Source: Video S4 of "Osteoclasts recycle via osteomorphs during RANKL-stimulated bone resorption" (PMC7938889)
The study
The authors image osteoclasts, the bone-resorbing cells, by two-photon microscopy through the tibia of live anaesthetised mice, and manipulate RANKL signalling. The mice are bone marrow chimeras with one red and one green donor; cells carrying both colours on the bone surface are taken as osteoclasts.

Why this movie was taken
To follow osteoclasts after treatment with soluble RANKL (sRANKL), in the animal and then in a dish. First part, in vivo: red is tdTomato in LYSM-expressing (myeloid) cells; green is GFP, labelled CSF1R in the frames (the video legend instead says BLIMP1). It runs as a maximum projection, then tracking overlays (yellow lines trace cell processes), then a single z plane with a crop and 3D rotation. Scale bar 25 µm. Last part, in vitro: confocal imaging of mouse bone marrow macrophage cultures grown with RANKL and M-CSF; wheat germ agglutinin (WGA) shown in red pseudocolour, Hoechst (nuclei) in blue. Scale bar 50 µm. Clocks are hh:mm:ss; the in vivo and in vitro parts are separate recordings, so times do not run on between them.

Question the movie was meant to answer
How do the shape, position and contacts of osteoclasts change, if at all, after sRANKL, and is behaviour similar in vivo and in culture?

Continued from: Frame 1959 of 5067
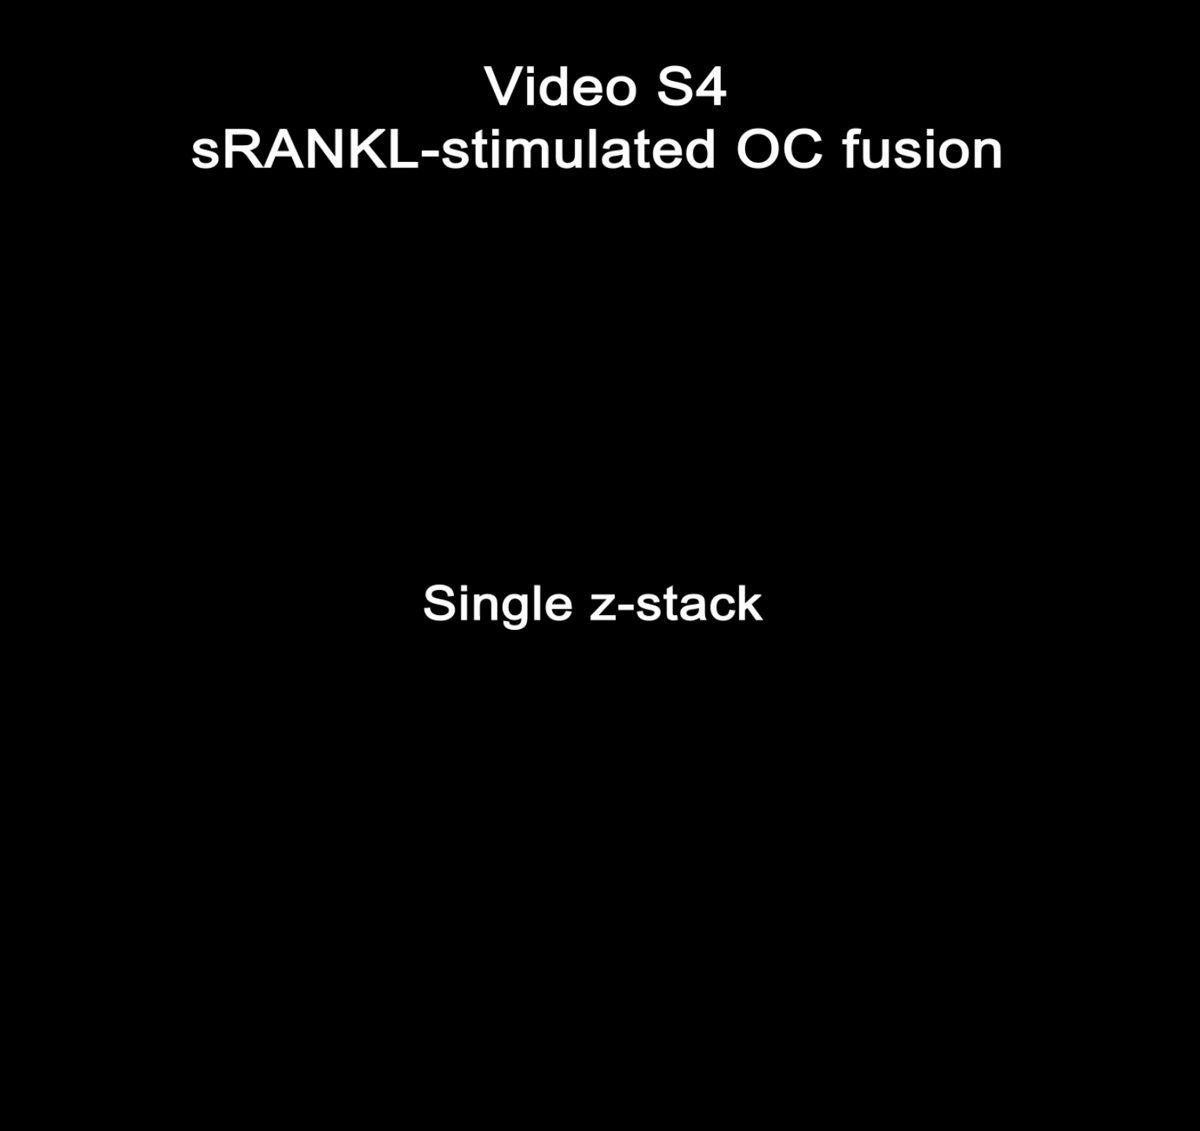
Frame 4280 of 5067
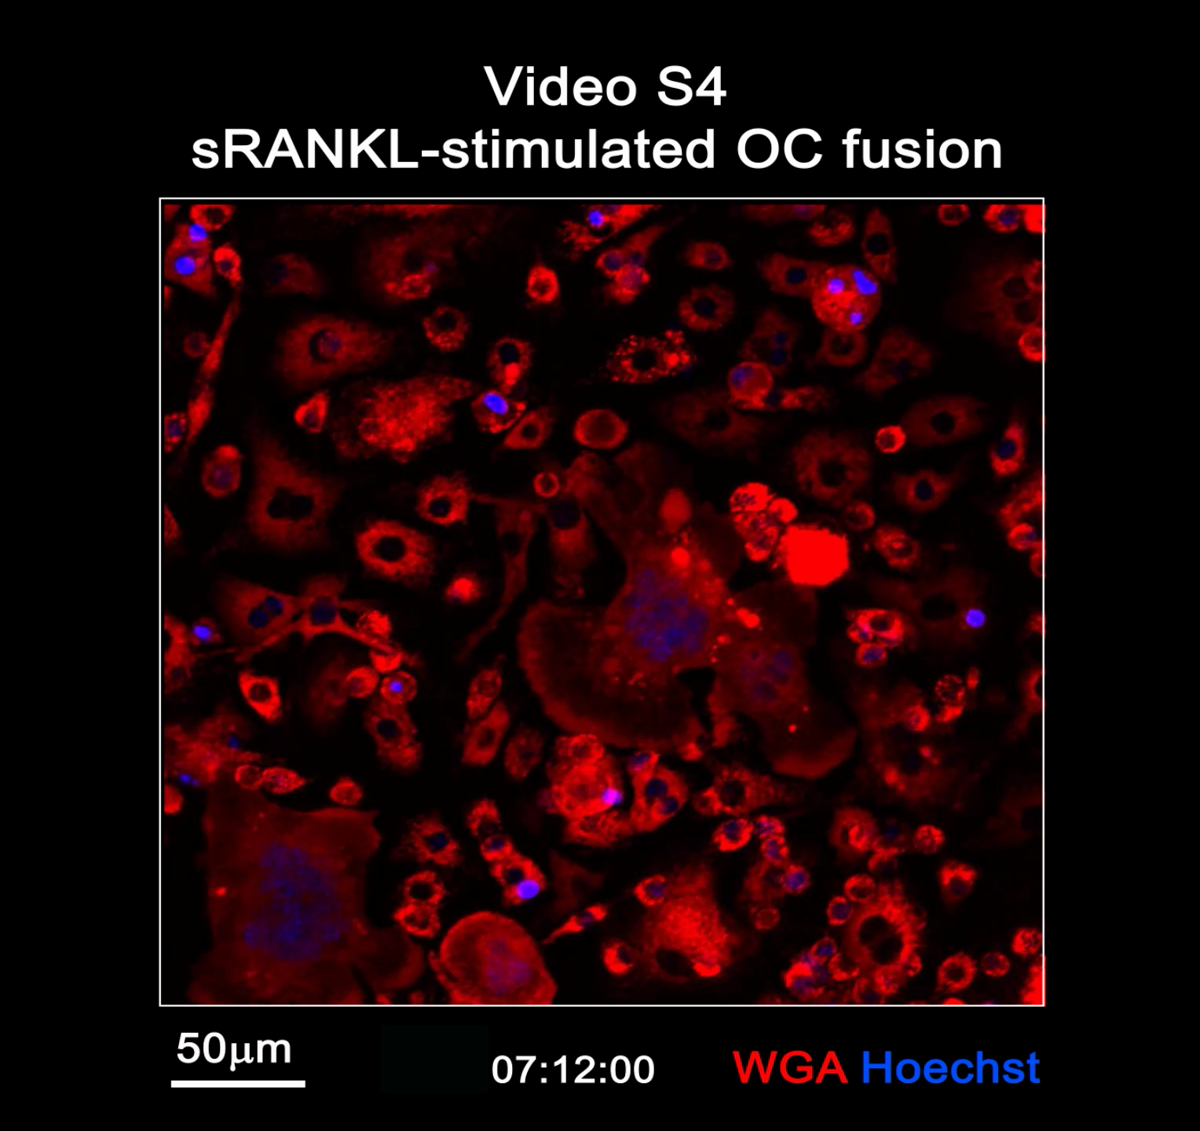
The in vivo pair really does join within one optical plane, and a second pair now approaches in culture. At 3:52:30 a single plane shows tdTomato unbroken through a neck about 12 µm wide between two clefts, and turning the volume reveals no gap from any side. Stacked cells are therefore an unlikely cause of the continuity, although a membrane thinner than the resolution could remain. GFP stays in one compact patch of the lower cell in this plane too.

Macrophages grown with RANKL and M-CSF have built giant multinucleated osteoclasts. At 24 minutes one spread over roughly 150 µm holds more than 20 clustered nuclei, among mostly mononuclear cells; repeated fusion is the established source of such cells. WGA binds membrane glycoproteins, so thin, flat osteoclasts look dim while compact cells look bright.

A smaller osteoclast with a few nuclei meets the large one by 5:42:00, beside a cell about 20 µm across with one nucleus. By 6:00:00 that small cell has joined the smaller osteoclast, labelled "Fusion", while a thin gap again separates the two osteoclasts. They overlap from 6:18:00 and broadly abut at 7:12:00, with a cleft on one side and nuclear groups still about 43 µm apart. Contact, parting and renewed contact thus occur here as in vivo. Hoechst fades in most nuclei, probably by bleaching or export.

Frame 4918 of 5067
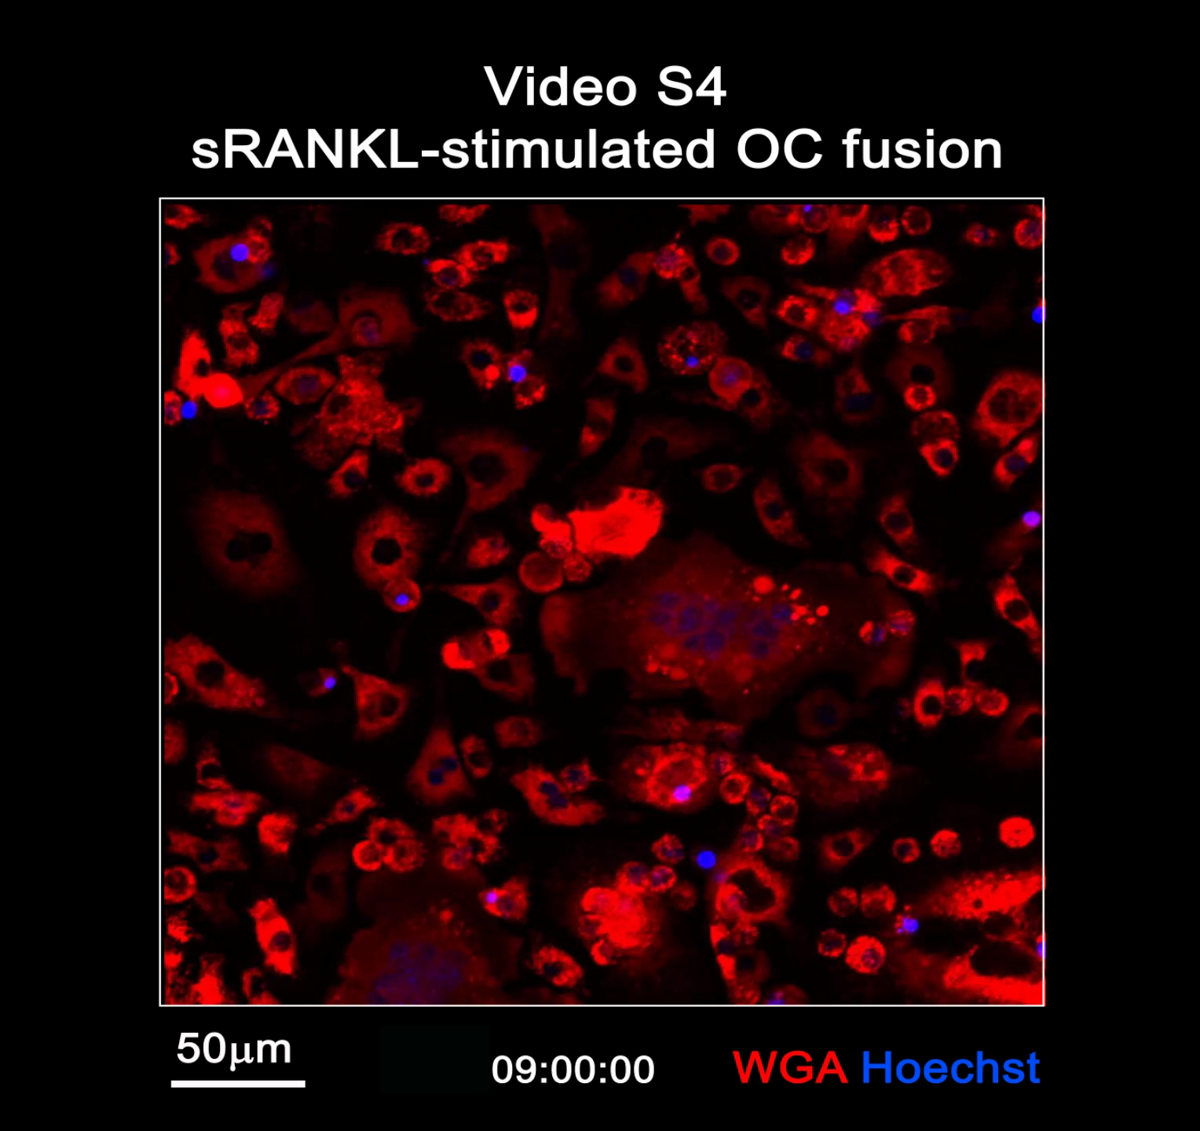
The two cultured osteoclasts now behave as one multinucleated cell, giving stronger evidence of fusion than the pair in vivo. The authors outline two cells at 7:18:00; by 7:30:00 the WGA border between them is already gone and a single sheet carries both nuclear groups, so they join within about 12 minutes, too quickly for these images to catch the pore. The remaining cleft shallows over the next half hour, and the "Fusion" label comes only at 8:00:00. The nuclear groups draw from about 43 to 28 µm apart by 7:54:00, then form one elongated cluster by 9:00:00. Shared cytoplasm would let this happen, with microtubule motors probably moving the nuclei. This favours close contact or early fusion at 7:12:00 over separation, although WGA does not test cytoplasmic mixing.

The long arm on the smaller cell's side retracts by 8:42:00, leaving a compact body about 140 µm long. Actomyosin contraction probably reshapes the cell, while WGA-rich vesicles persist near the former border. Bright rounded cells pass along its edge without merging, so proximity alone does not commit cells to fusion.

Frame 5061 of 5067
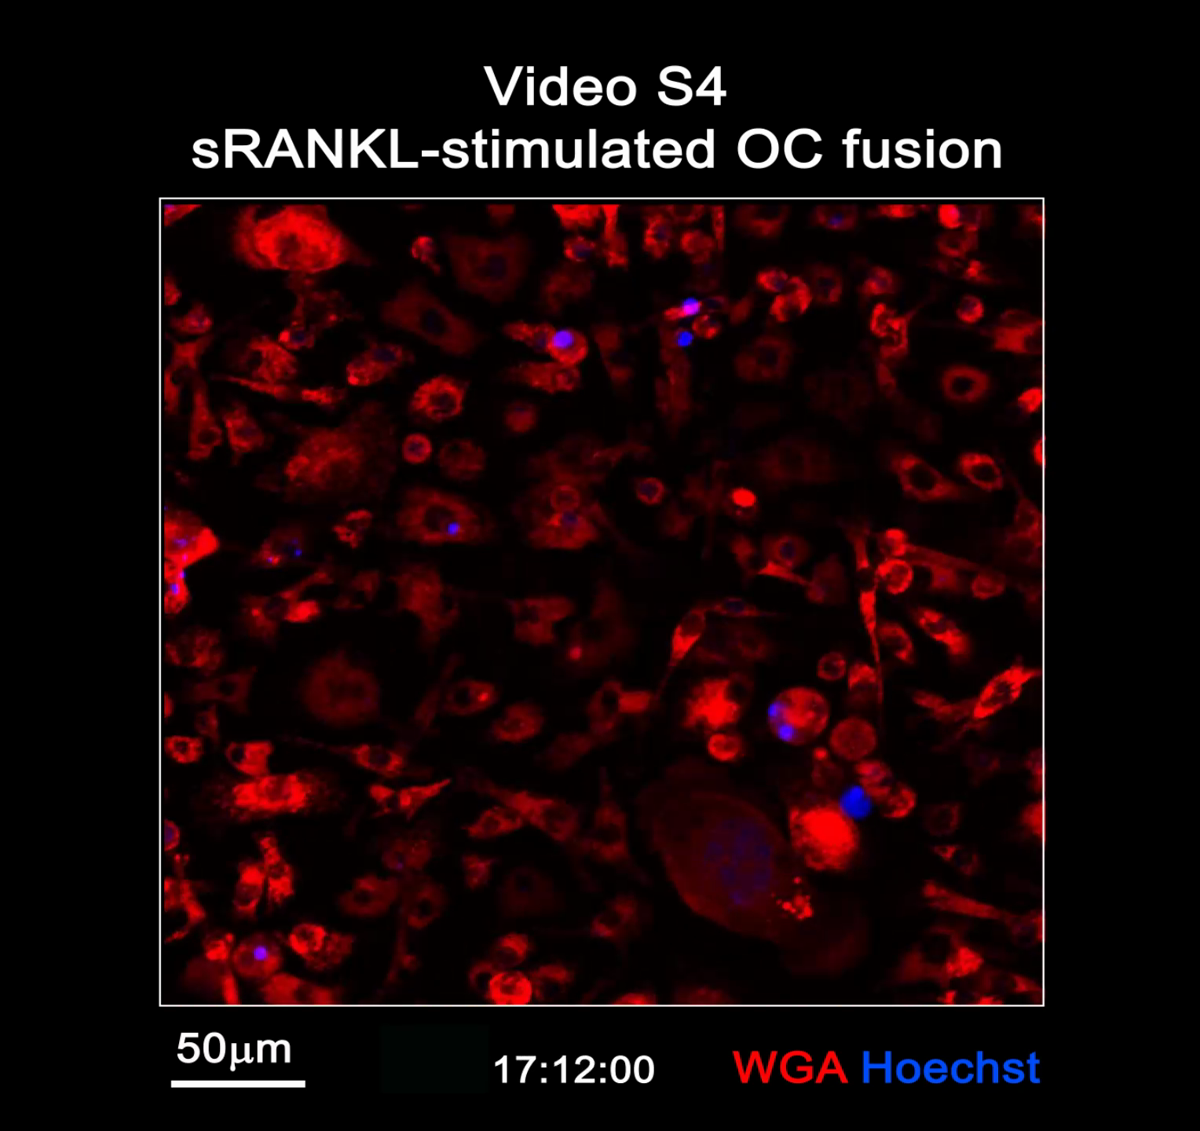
The fused cell in culture lasts as one motile unit for another eight hours, with a single nuclear cluster and no returning cleft. This strengthens the case for true fusion here, because two adhering cells would probably part or keep separate nuclear groups; the pair in vivo, with no nuclear marker, cannot be judged this way.

The cell contracts from about 140 µm to a rounded body about 65 µm across by 10:30:00, then spreads into two broad lobes by 12:06:00. It changes shape without dividing visibly, probably as actomyosin contraction alternates with actin-driven spreading. Most of its migration follows, carrying the nuclei roughly 85 µm between 13:00:00 and 16:06:00, while a granular macrophage-like cell shows little net shift. WGA-rich vesicles stay near the edge but become fewer in view, perhaps through release, digestion or a focus change.

One bright compact neighbour leaves, and another abuts the cell at 17:12:00 without visible merging, so fusion remains selective.

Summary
Osteoclasts form when myeloid precursors, kept alive by M-CSF and driven by RANKL, fuse into multinucleated cells that resorb bone. In the living tibia after sRANKL, two tdTomato-positive osteoclasts start about 11 µm apart. The upper cell extends a process, probably actin-driven, that first appears to touch its partner at 31 to 33 minutes (the two playbacks' clocks differ by up to about 4 minutes for the same images). The pair joins near 40 minutes, parts at 46 to 48, rejoins by about 55 and parts again near 91 to 96. It rejoins by 1:42:00, the authors mark "Fusion" at 2:06:00, and a junction 11 to 20 µm wide persists to 3:52:30 while its edge clefts open and close. Both bodies stay largely in place as their arms bead, thicken and retract. A single plane at 3:52:30 shows tdTomato continuous through a neck about 12 µm wide.

In culture, giant cells are present by 24 minutes. A small mononuclear cell joins the smaller osteoclast by 6:00:00. That osteoclast touches a giant cell at 5:42:00, parts, abuts it at 7:12:00 and loses the border by 7:30:00, with one nuclear cluster by 9:00:00. The fused cell contracts, respreads, and carries its nuclei about 85 µm between 13:00:00 and 16:06:00.

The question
The movie answers partly. Shape and contacts clearly change: the gap closes (frames 1090 and 1178), a broader contact forms (1332), and the junction lasts (1794 and 1805), although clefts return (1959). Position changes little in vivo beyond shared drift, but the fused cell in culture later migrates. Both settings show contact, parting, renewed contact and a vanishing border, so behaviour is broadly similar. Fusion is well supported in culture (4918 and 5061). In vivo it is likely but unproven: one plane and the rotated volume argue against stacked cells, but both partners carry tdTomato and no nuclei are marked. The GFP left in the lower cell (738) does not argue against it, because GFP was confined to part of that cell before any contact.

This movie has no untreated cells. A before-and-after recording from the same study shows thin processes lost after sRANKL, but about 16% of the outline changed per 5.5 minutes both before and after, and one "Fusion" is marked before treatment, so these joins cannot be credited to sRANKL from the movies alone.

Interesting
1. Both pairs touch and part before a lasting junction forms. In cultured mouse osteoclasts brief contacts also precede fusion (PMC3349023), and multinucleated cells make metastable connections (PMC7554939). Adhesion may be reversible until a later commitment step, or narrow pores may reseal. I am fairly sure of the partings, less sure of the mechanism. A membrane marker with two separate cytoplasmic dyes, imaged in thin planes, would tell these apart.

2. The lower cell's foot swells into a bulb, its link fades and it becomes a C-shaped body carrying both labels. It could be a shed piece, perhaps like the osteomorphs reported to arise by osteoclast fission (PMC9718877). Confidence is low to moderate, because material out of focus may contribute. A nuclear reporter and photoconversion of the parent cell would show its origin and whether it is nucleated.

3. Contact does not ensure joining: the pointed neighbour touches the upper cell more than once and withdraws, and a compact neighbour in culture abuts without merging. Partners may differ in fusion competence, as staining and time-lapse of other cultures suggest (PMC4048669, PMC6221100). I am fairly sure of the behaviour, not the cause. Mixing DC-STAMP-deficient and normal cells could test it.

